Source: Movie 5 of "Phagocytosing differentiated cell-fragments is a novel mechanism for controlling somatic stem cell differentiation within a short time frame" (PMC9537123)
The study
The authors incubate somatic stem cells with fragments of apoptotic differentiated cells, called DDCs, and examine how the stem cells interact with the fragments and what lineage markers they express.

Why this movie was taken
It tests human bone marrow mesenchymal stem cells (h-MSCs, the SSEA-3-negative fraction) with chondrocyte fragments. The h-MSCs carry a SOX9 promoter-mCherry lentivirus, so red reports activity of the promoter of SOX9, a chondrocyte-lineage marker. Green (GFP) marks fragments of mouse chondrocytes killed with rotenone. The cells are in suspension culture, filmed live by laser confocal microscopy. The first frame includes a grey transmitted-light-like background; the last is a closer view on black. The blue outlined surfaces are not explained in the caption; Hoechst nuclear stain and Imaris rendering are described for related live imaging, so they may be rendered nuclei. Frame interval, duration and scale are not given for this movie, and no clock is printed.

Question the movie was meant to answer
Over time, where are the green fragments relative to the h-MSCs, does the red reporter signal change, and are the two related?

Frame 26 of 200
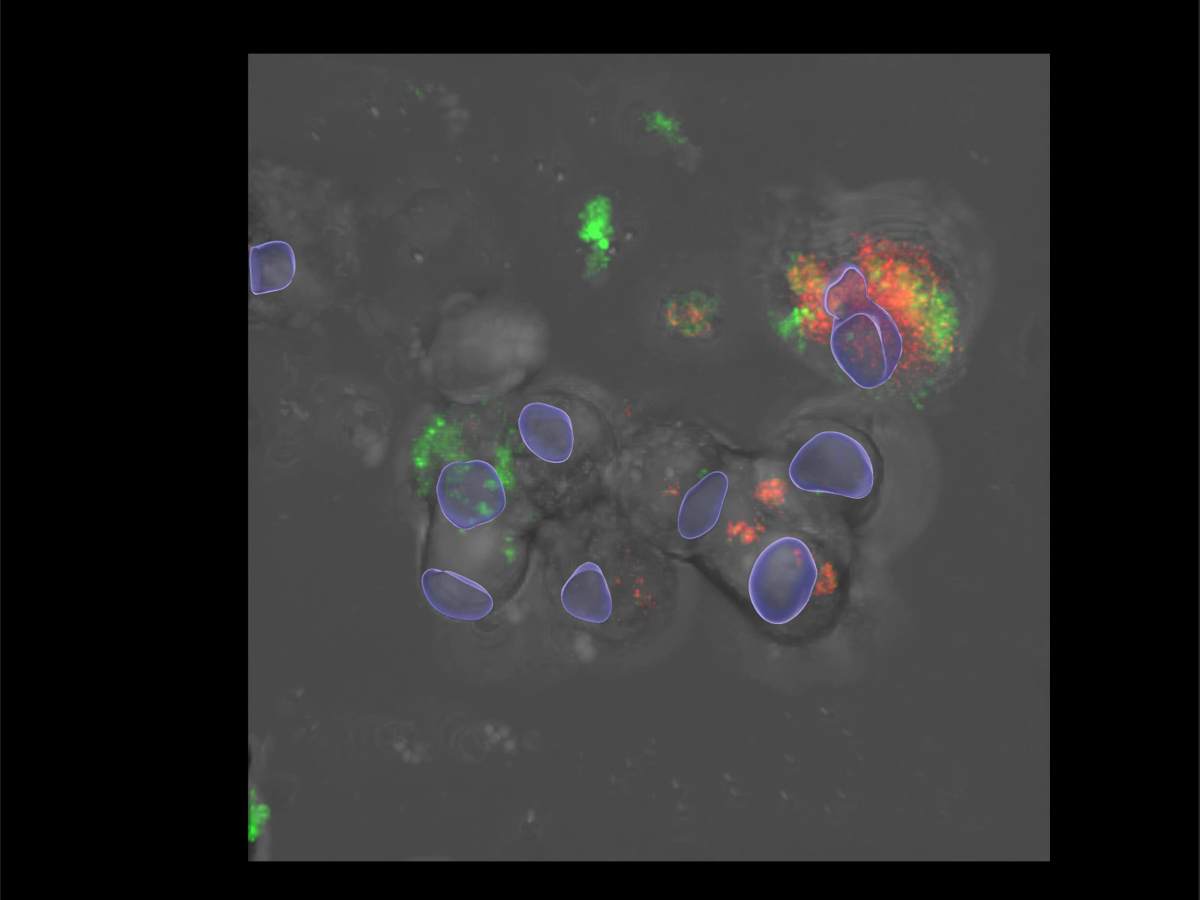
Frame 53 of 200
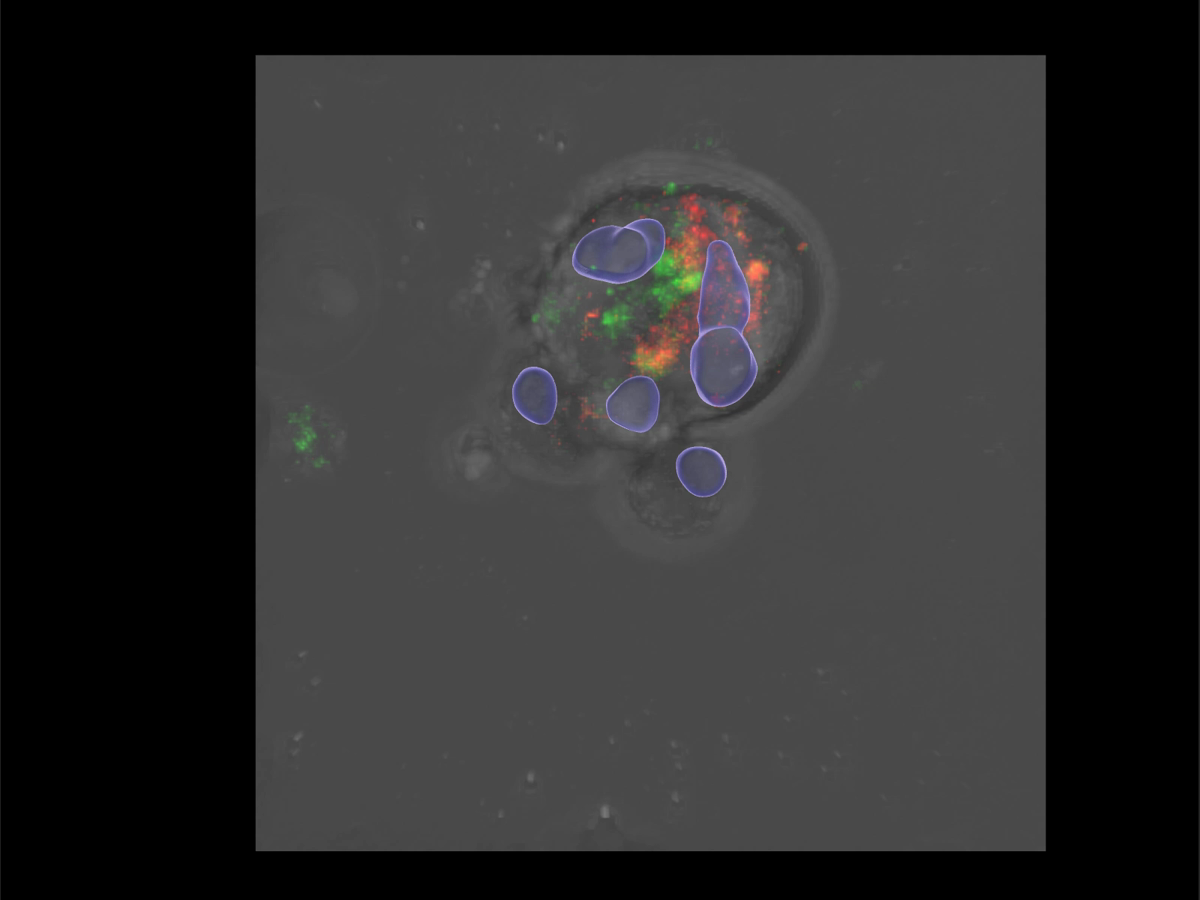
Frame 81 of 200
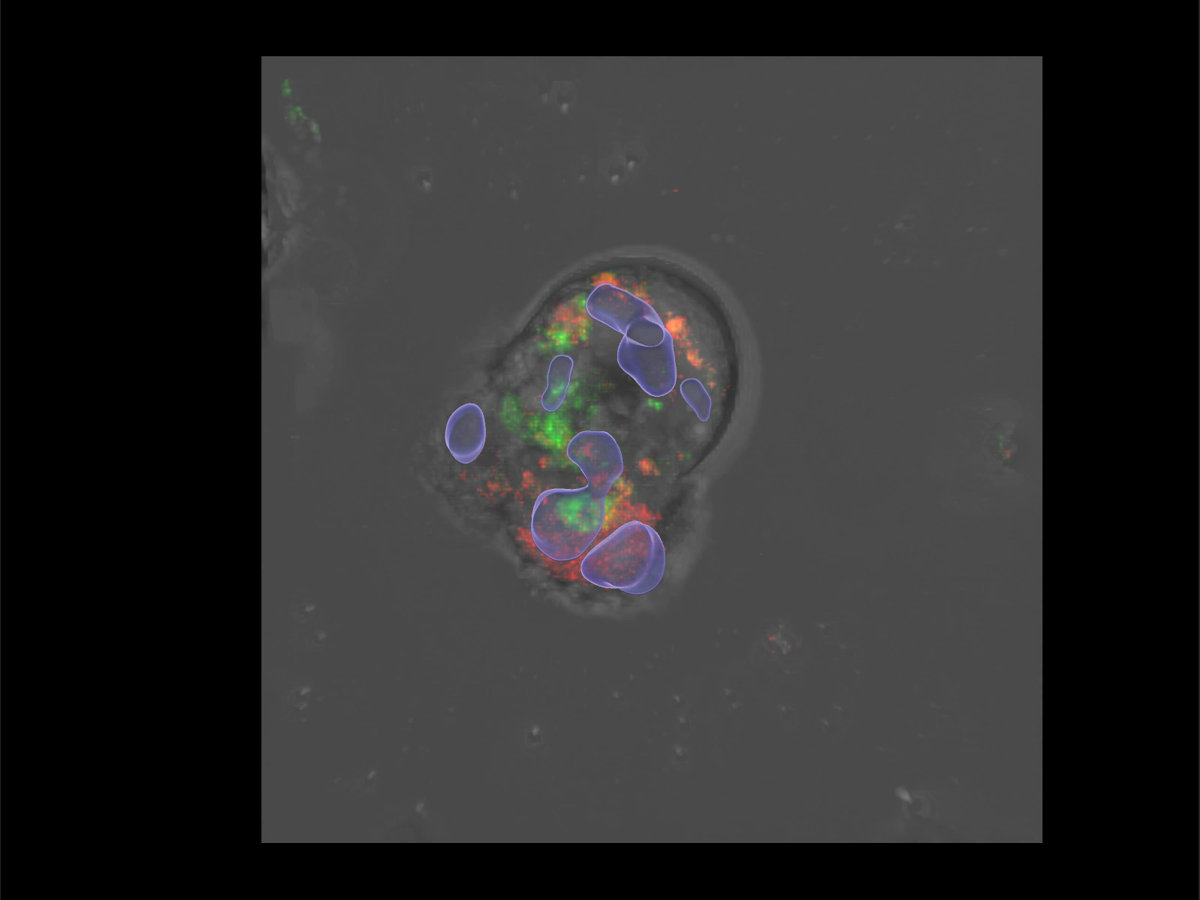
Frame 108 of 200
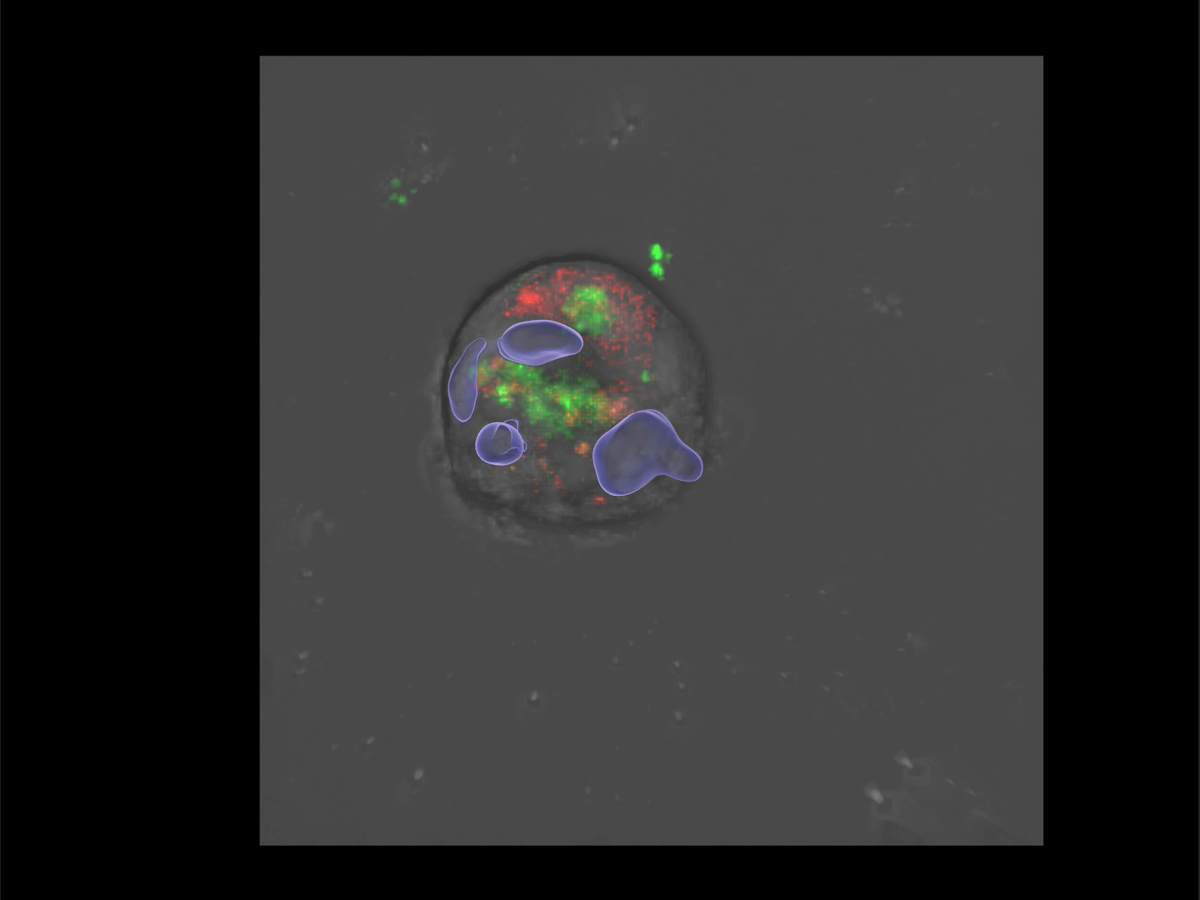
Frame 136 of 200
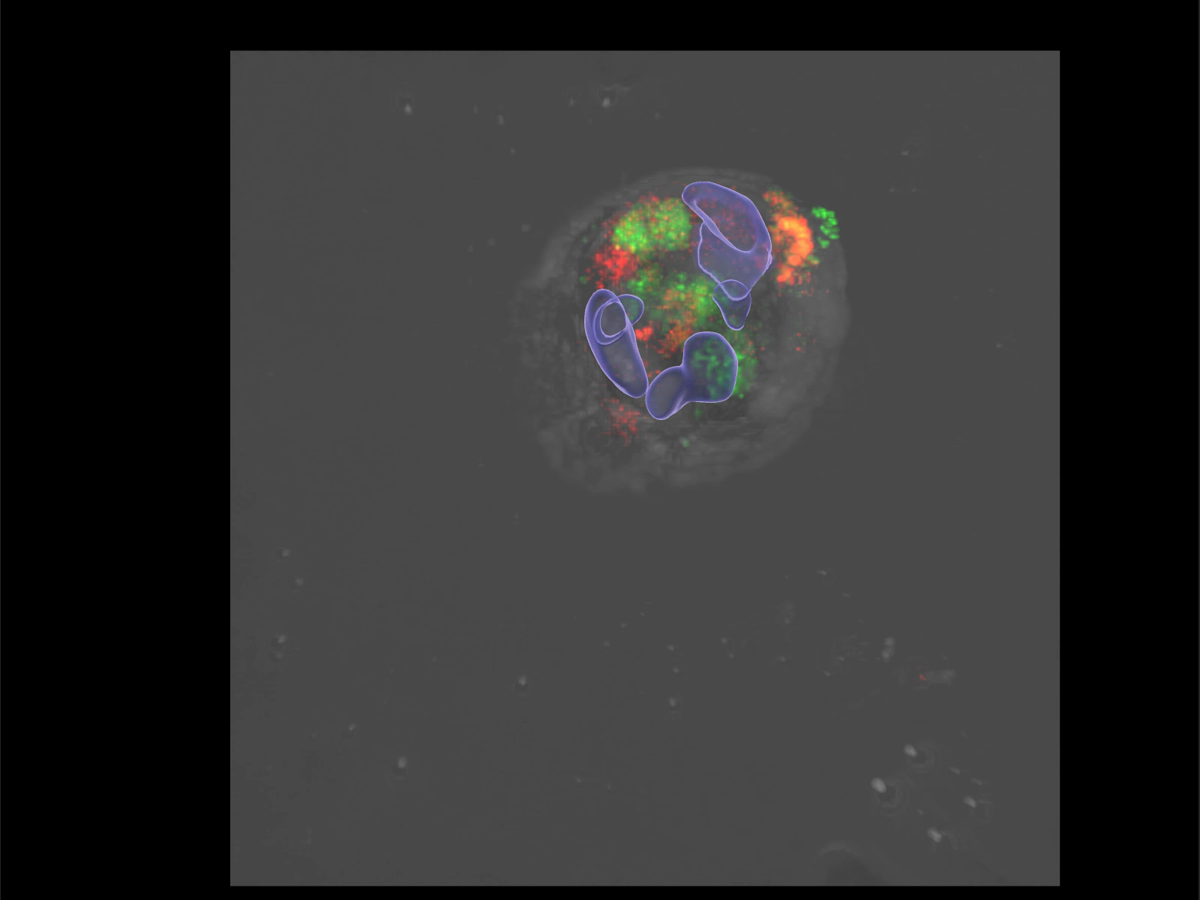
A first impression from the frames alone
The mCherry channel seems to hold two signals: coarse dual-channel granules and a fine mCherry-only haze. Seen: compact coarse granules often carry some signal in the GFP channel too (cells on one side of the cluster at 23-29, scattered spots at 63, 80, 97 and 103, the rim mass at 126-200). A finer, dispersed texture is nearly pure mCherry (around the GFP patch at 108, one flank at 120-126, the mCherry-rich patch and small lower patch at 136-200). Established: lysosomal autofluorescence can span both channels, whereas a free reporter protein should be dispersed. Inference: only the haze may report SOX9 promoter activity, while the coarse granules may be lipofuscin-like material or lysosomes holding fragments together with reporter. Pooling them in one intensity could hide or create a trend.

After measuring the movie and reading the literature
Red grain size does not predict green content
In this movie some red patches contain green signal and others do not, but coarse red granules are no greener than fine red speckle once red contrast is allowed for, so the red cannot be sorted by texture into background granules and true gene-reporter signal.

The decisive tests, reporter-free stem cells, spectra or lifetime, and a lysosome stain, cannot be run here, and the one general test that can be run came out against the claim.

The question is whether red in these fragment-fed stem cells comprises coarse granules seen in both channels and a fine red-only haze that might be the real SOX9 reporter. The examples named by the first reader exist. At frame 161 the rim mass has green/red 0.43, the red patch 0.12 and a diffuse lower patch 0.00; the difference holds at matched red brightness. The rim remains dual-channel in 4 of 4 rotation views after the blue surfaces are removed. Pure-green debris and pure-red patches exclude direct cross-talk in this rendering.

Texture nevertheless does not predict colour. Over about 40 time-points, 71 of 273 coarse peaks and 654 of 2169 fine peaks are nearly pure red, with no gap in either distribution. Coarse peaks did seem to hold more centred green (10.4 versus 4.7 levels, 28 of 32 frames), but they are chosen for higher red contrast. Per unit of red excess the values are 0.127 and 0.148, with coarse higher in 14 of 32 frames, which is chance. I therefore withdraw that reading. Matching without red contrast still favours coarse peaks, 144 of 215 pairs; adding red contrast reverses it in only 18 pairs, too few to settle it.

The simplest account is regional mixing of red and green material (65%). What the red is remains unknown. It is present as granules in frames 1-4, of which 9 of 15 coarse peaks are almost green-free, and red is visible in the paper's 0 h panel, so some precedes filming. The haze is not convincingly free protein either: it is patchy and not evident in two nuclei at frame 161, though the blue overlay biases that reading. In Movie 4, one cell with another reporter shows nuclear red, covering 13-51% of nuclear pixels in most late samples and 94% only in the last.

Fig. 3C marks the orange rim mass at 24 h as an example; the passages read do not discuss red texture, and supplement text gives only in vivo autofluorescence controls. Persistence of mCherry in lysosomes and lysosomal autofluorescence in human MSCs are already known. What is left is a caution: intensity in this movie cannot be assigned to reporter by eye or by grain size. A small special class, such as the single rim mass, is not excluded.

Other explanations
1. First reader: coarse = autofluorescent/lysosomal, haze = reporter. 10%. For: MSC lysosomal autofluorescence is established; red granules exist in frames 1-4; red-only haze patches exist. Against: coarse peaks share no fixed G/R; 9/15 early coarse peaks are almost green-free; 14/32 frames.
2. A special subset only: the rim mass and some granules are fragment-plus-red compartments or autofluorescence, the rest is reporter. 15%. For: rim green at all red levels and in 4/4 views. Against: one mass, 28% saturated, and its fine-scale R-G correlation (0.22-0.27) is no higher than the red patch at 161 (0.21).
3. Projection and display effects alone (overlap, saturation, black-level clipping). 8%. For: dependence on surrounding green. Against: rim stays dual in all views.
4. Channel cross-talk. 2%. Against: pure-green debris R/G 0.0 and pure-red patches G/R 0.0.
Haze as free reporter is also doubtful: at 161 two nuclear interiors show no positive red (blue overlay biases this) while patches read 44 and 129. In Movie 4 red covered 13-51% of nuclear pixels in frames 601-961 and 94% only in the last sampled frame (one cell, different cell type and reporter), so this contrast is suggestive only.

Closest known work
Nearest: PMC3931630 (opened): mCherry keeps fluorescing in lysosomes, so punctate red need not be current synthesis. Differs: lysosomal fusion proteins. Nothing new is established beyond it here.
PMC6376004 (opened): human MSC autofluorescence rises with granularity and senescence, lipofuscin in lysosomes. Differs: flow cytometry, no reporter.
PMC13399571 (opened): mCherry puncta colocalise with LC3B and mCherry also enters nuclei in cell lines. Differs: constitutive expression.
PMC9537123 (source, opened): same movie; pattern not discussed in passages read.
PMC8973892 (listing only, not opened): microglial autofluorescent granules affect fluorescence assays.

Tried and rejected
Two classes by G/R: no gap. Object size: inconsistent. Raw centred green excess: looked positive (28/32 frames) but vanished per unit red excess (14/32 frames). Edge-on correlation 0.49: reduced to 0.27 after removing the blue surface; the other edge-on region fell from 0.32 to -0.02. Brightness as sole cause of regional differences: rejected at 161. Cross-talk: rejected. Duplicate frames: about 40 time-points held 3-4 frames, one used each. No red-versus-time trend claimed: zoom changes and cells drift.

